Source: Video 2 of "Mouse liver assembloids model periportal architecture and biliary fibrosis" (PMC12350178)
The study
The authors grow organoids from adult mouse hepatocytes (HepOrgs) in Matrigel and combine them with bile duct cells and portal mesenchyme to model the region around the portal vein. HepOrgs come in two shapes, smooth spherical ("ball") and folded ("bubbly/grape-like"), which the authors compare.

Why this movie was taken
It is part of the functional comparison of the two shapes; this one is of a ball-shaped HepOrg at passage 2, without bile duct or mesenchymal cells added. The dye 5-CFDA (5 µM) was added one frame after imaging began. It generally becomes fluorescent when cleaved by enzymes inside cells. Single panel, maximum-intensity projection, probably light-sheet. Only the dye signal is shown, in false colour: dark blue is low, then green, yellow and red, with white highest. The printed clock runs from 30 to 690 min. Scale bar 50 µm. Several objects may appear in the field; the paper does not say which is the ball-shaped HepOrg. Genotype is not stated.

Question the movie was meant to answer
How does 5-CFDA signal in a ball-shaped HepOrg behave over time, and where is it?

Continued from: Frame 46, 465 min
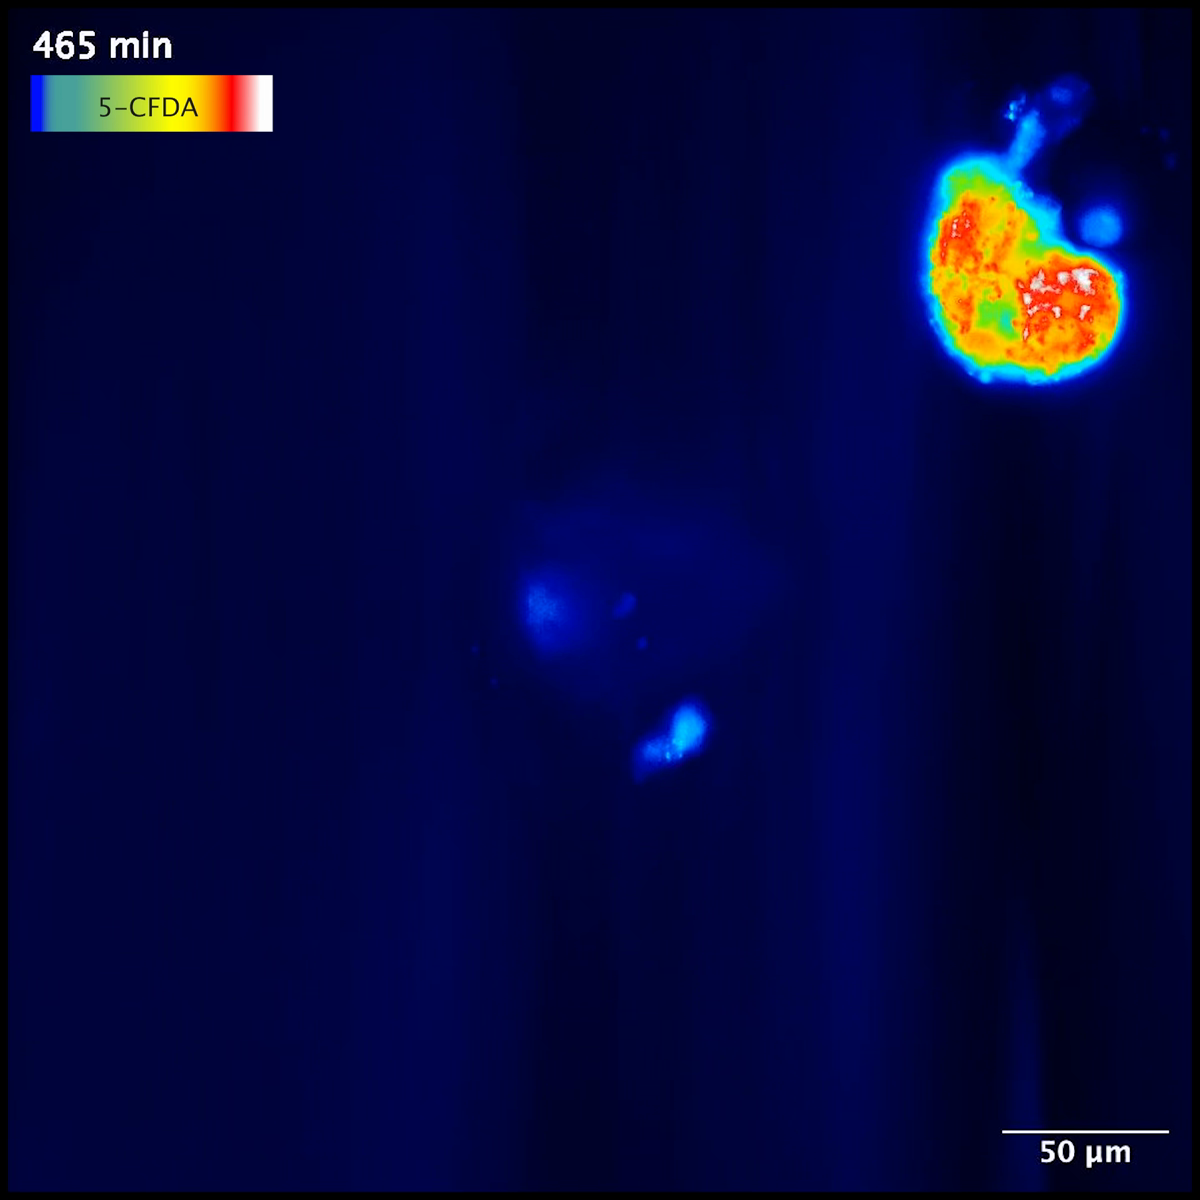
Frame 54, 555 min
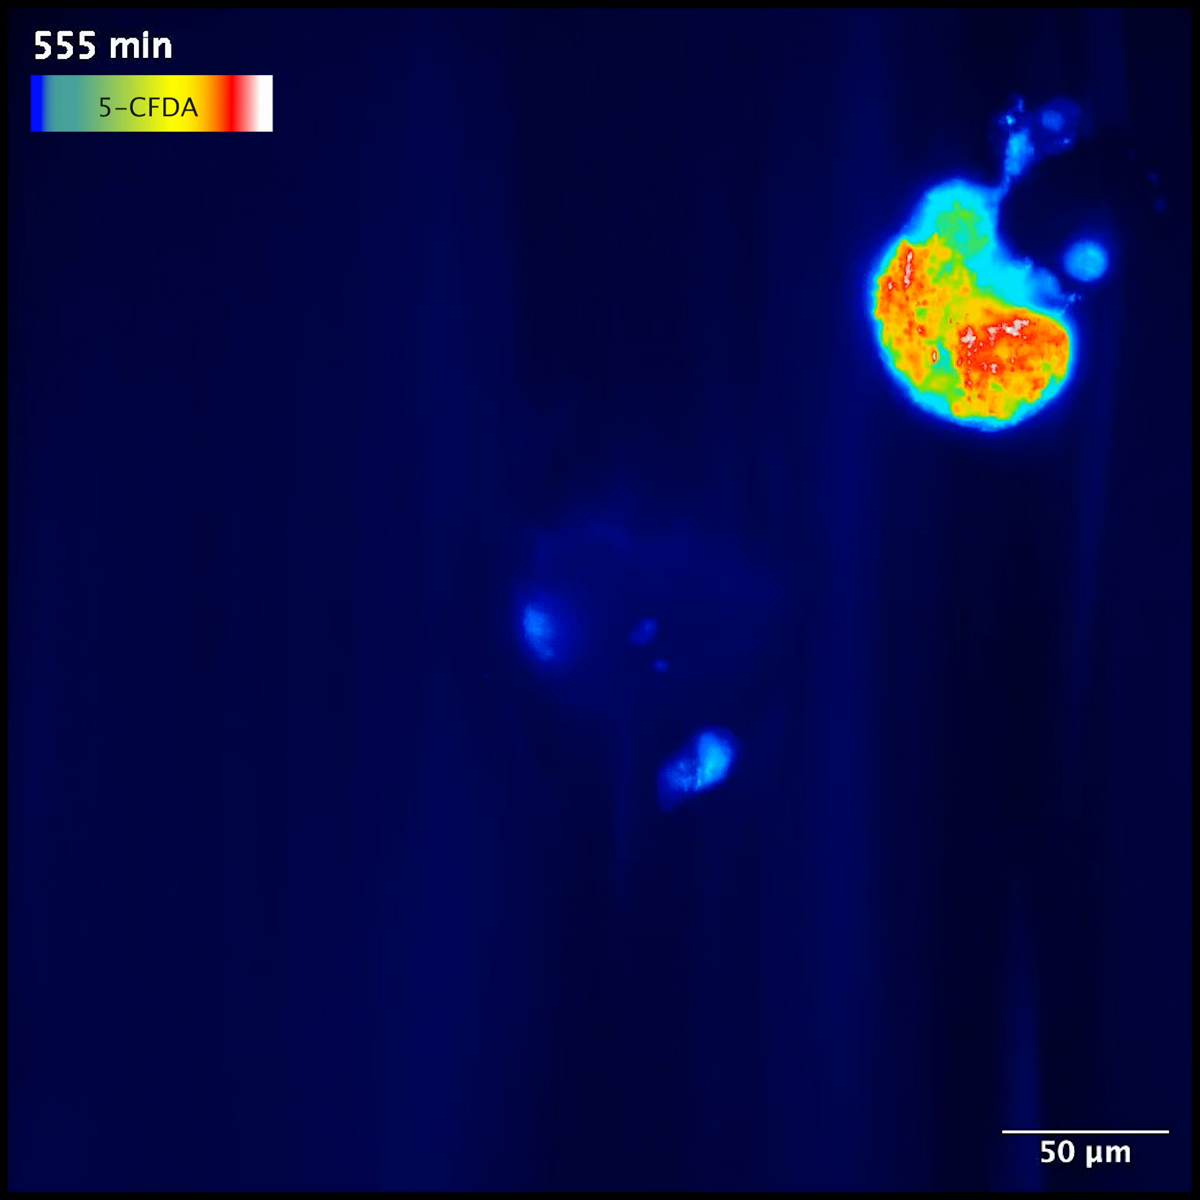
The cluster's cells keep losing carboxyfluorescein slowly while retaining most of it, and the loss is sharply regional. The tip of the first-patch lobe and the side facing the notch fall to low, fairly even signal, while the outer flank and opposite lobe stay high. The clear boundary suggests neighbouring cells differ in export or leakage, although brighter cells may simply be sliding off dimmer ones. In the opposite lobe, foci briefly regroup, then shrink to fine specks; the low area breaks up and its largest part narrows. Neither change resembles a filling lumen or a connected canalicular network.

The cluster's main mass moves about 20 µm while its dim tip lags, so the cluster is deforming. Mid-field structures now shift roughly 6-11 µm too, so gel or sample drift probably contributes. The 13 µm body keeps its shape and signal, favouring an intact cell over a bleb.

In the rounded mid-field structure, the brighter patch sharpens into a crescent at its edge, probably one or a few loaded wall cells beside a faintly labelled interior. The small spot in its interior and the elongated neighbour shift one way while the edge patch shifts slightly the other. The structure may therefore be turning, or the spot may lie outside it.

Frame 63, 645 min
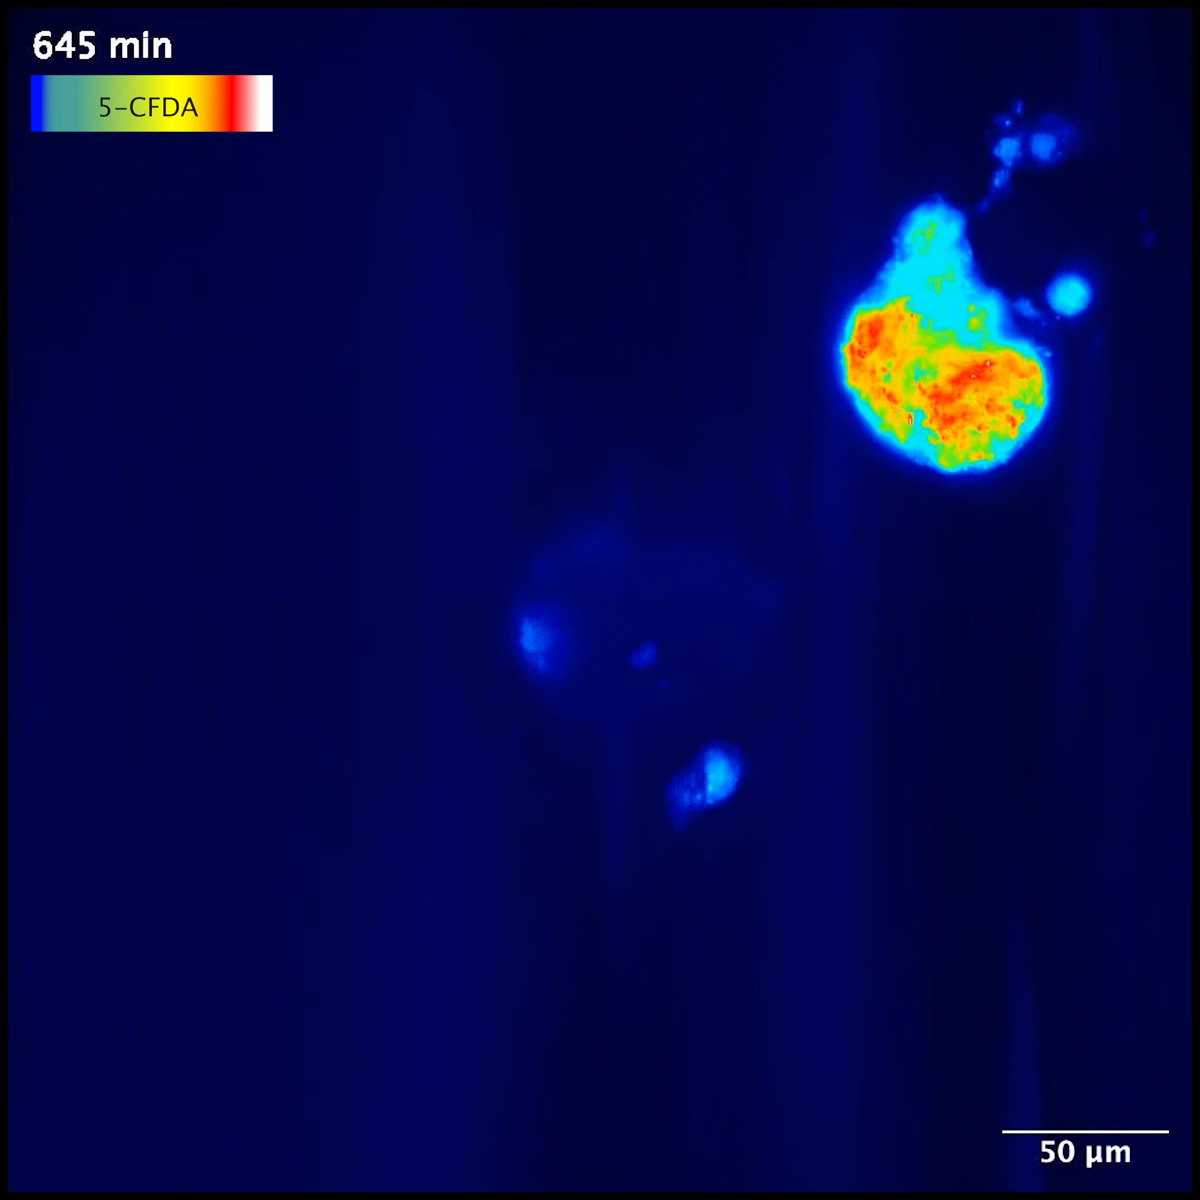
The cluster's cells continue their slow net loss of carboxyfluorescein, and the small foci now go too: the top-of-scale spots in the opposite lobe shrink steadily and are nearly gone by 645 min. The lobe's general signal also falls but stays well above that of the neck. Sealed canaliculi that kept receiving exported product should hold or gain signal, so these foci were probably temporary stores, either leaky spaces between cells or vesicles, although a falling dye supply or rotation could also explain some of the loss. The dim tip stretches into a neck roughly 30-40 µm long as the brighter mass moves about 16 µm and the tip lags. This favours brighter cells sliding off dimmer ones as part of the boundary's origin. The strand to the trailing material thins into beads. The 13 µm body brightens slightly while the neck's tip dims, as expected if it is intact and still retains dye.

The rounded mid-field structure keeps a smooth outline about 80 µm wide, which supports it as the ball-shaped candidate. Its interior is only marginally above the surroundings, and its edge patch has begun to fade slightly. It has no luminal pool.

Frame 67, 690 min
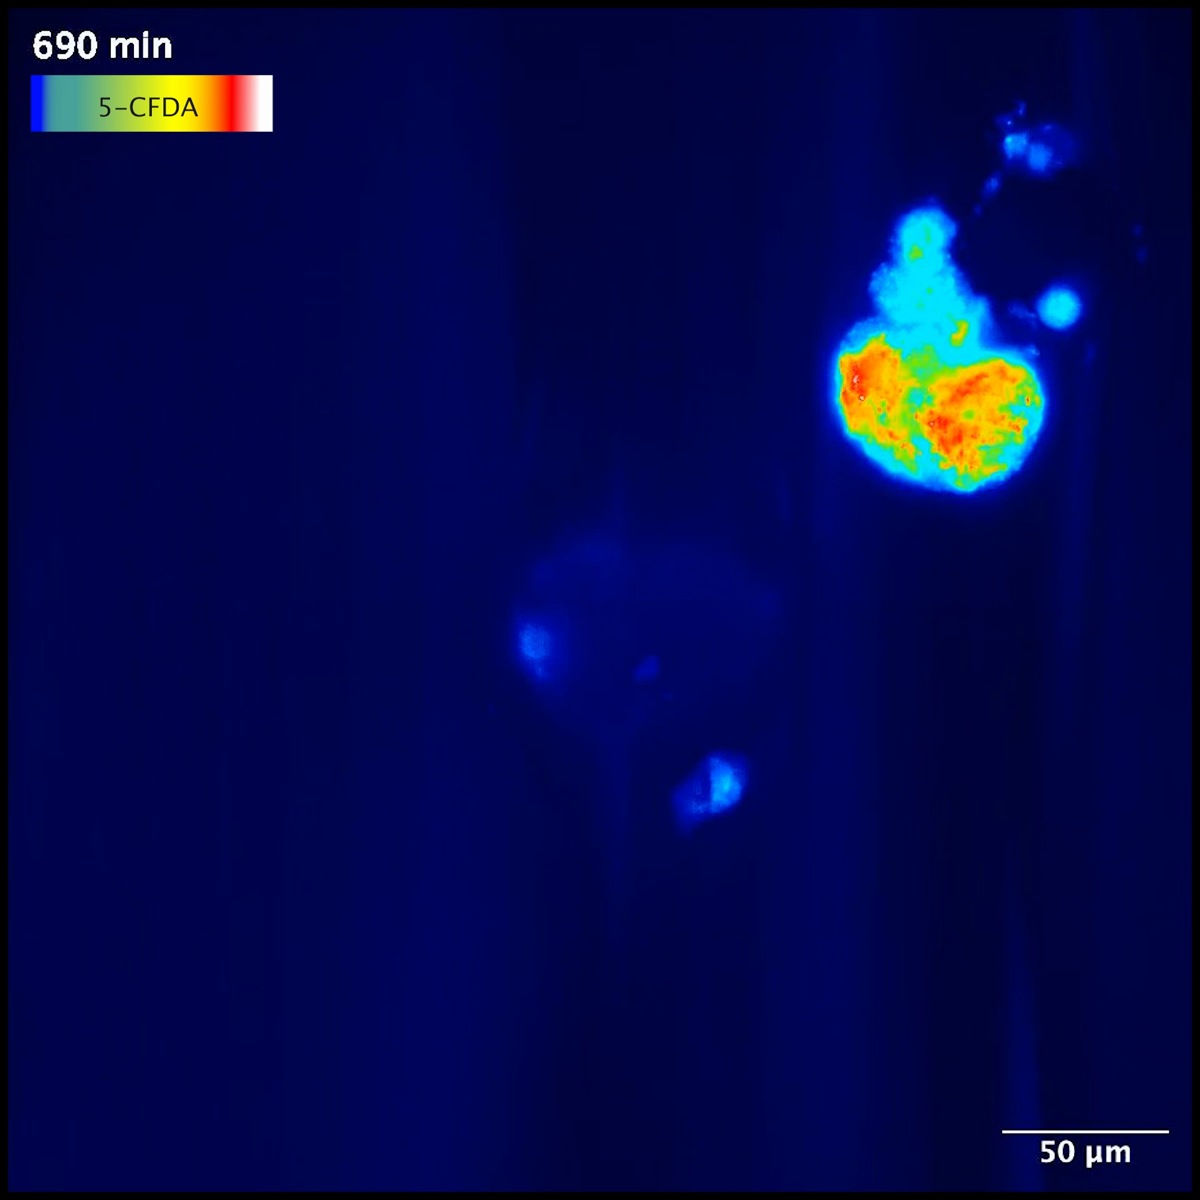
The cluster's cells end the movie still holding most of their carboxyfluorescein; loss over these 45 min is slight. The lower-signal seam between the two bright parts widens, while the dim neck becomes scalloped, with a waist below its tip, as if individual cells were rounding up and loosening. The neck zone lengthens by about 10 µm. About half of that is stretch, as the main mass moves about 6 µm and the tip only about 2 µm; the rest is signal falling at its base. One focus at the base brightens gradually, and tiny top-of-scale spots appear on the outer flank, so small-scale concentration has not ended. These foci stay isolated, fitting vesicles or small intercellular pockets better than a connected canalicular network.

The rounded mid-field structure keeps its smooth outline, while its edge patch fades a little further, suggesting efflux or leakage now exceeds cleavage there. If this is the ball-shaped HepOrg, it shows weak, local loading and no large luminal accumulation over 11 h. That is consistent with poor vectorial export, but poor uptake, low esterase activity or export back into the medium remain possible.

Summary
5-CFDA enters cells, and esterases convert it to charged, fluorescent carboxyfluorescein. It builds up where cleavage is strong and export weak (PMC4332201), while polarised hepatocytes can pump such anions into sealed canaliculi, so location reports export as well as cleavage. The field is dark at 0 min, so the later signal comes from the dye.

The irregular cluster loaded strongly. From 30 to 210 min its signal rose, mainly in a peripheral band around a dimmer centre. Foci formed from 240 min and were briefly linked by a beaded chain about 25 µm long at 300-330 min. Mean signal levelled off from about 285 min, and slow, patchy loss followed after about 400 min. The foci regrouped, fragmented and mostly shrank by 645 min, never forming a lasting connected network. Meanwhile the cluster moved and deformed, and its dim tip stretched into a neck.

The rounded mid-field structure, probably the ball-shaped HepOrg, stayed faint. Its outline, about 80 µm wide, could be traced from about 285 min. One edge patch sharpened by 555 min and faded slightly by 690 min; the only interior focus was one small dim spot that may lie outside it. Cleavage, efflux and dye supply probably set these time courses together, but the movie does not separate them.

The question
Partly answered. If the smooth, rounded mid-field structure is the ball-shaped HepOrg, which its shape and central position support, it gains only weak signal over 11 h. This signal is diffuse at 210 and 375 min, then most concentrated in one edge patch at 555 and 690 min. No frame shows a luminal pool or canalicular network. In the bubbly HepOrg of Video 1, rounded lobes fill diffusely within 60 min and clear to background by about 240 min, while compact granular patches brighten. The ball's brighter side loads more slowly, over about 120 min, and does not clear by 375 min. That fits weaker uptake, cleavage and export, without showing which. Spherical hepatocyte organoids made from human embryonic stem cells also lacked a functional canalicular network (PMC13039810).

If the bright cluster is the intended HepOrg, the answer becomes strong loading, a plateau from about 285 min and slow loss, with transient foci and a brief chain but no lasting network.

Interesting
1. The cluster and the rounded structure share a field yet load very differently. Esterase activity, dye access, efflux or cell identity could differ. The contrast is certain, its cause is not. Testing: load a freely permeant, esterase-independent dye alongside, inhibit MRPs, then stain for hepatocyte markers and viability.

2. The cluster travels roughly 80 µm toward the rounded structure, whereas mid-field landmarks shift only about 13-23 µm. Drift therefore probably explains only part of it; active migration, contraction or loose gel could explain the rest. Confidence is moderate. Testing: track gel beads and nuclei, with and without a myosin inhibitor.

3. From 555 to 690 min the 13 µm body brightens slightly while the tip of the neck dims, so the two end at about the same level. Fading under illumination therefore cannot be the whole cause of the neck's loss. If the body is a detached cell, losing neighbours may have removed its apical outlet, so it keeps what it cleaves. This is speculative. Testing: image a membrane marker and tagged MRP2 with a death dye, comparing attached and detached cells.

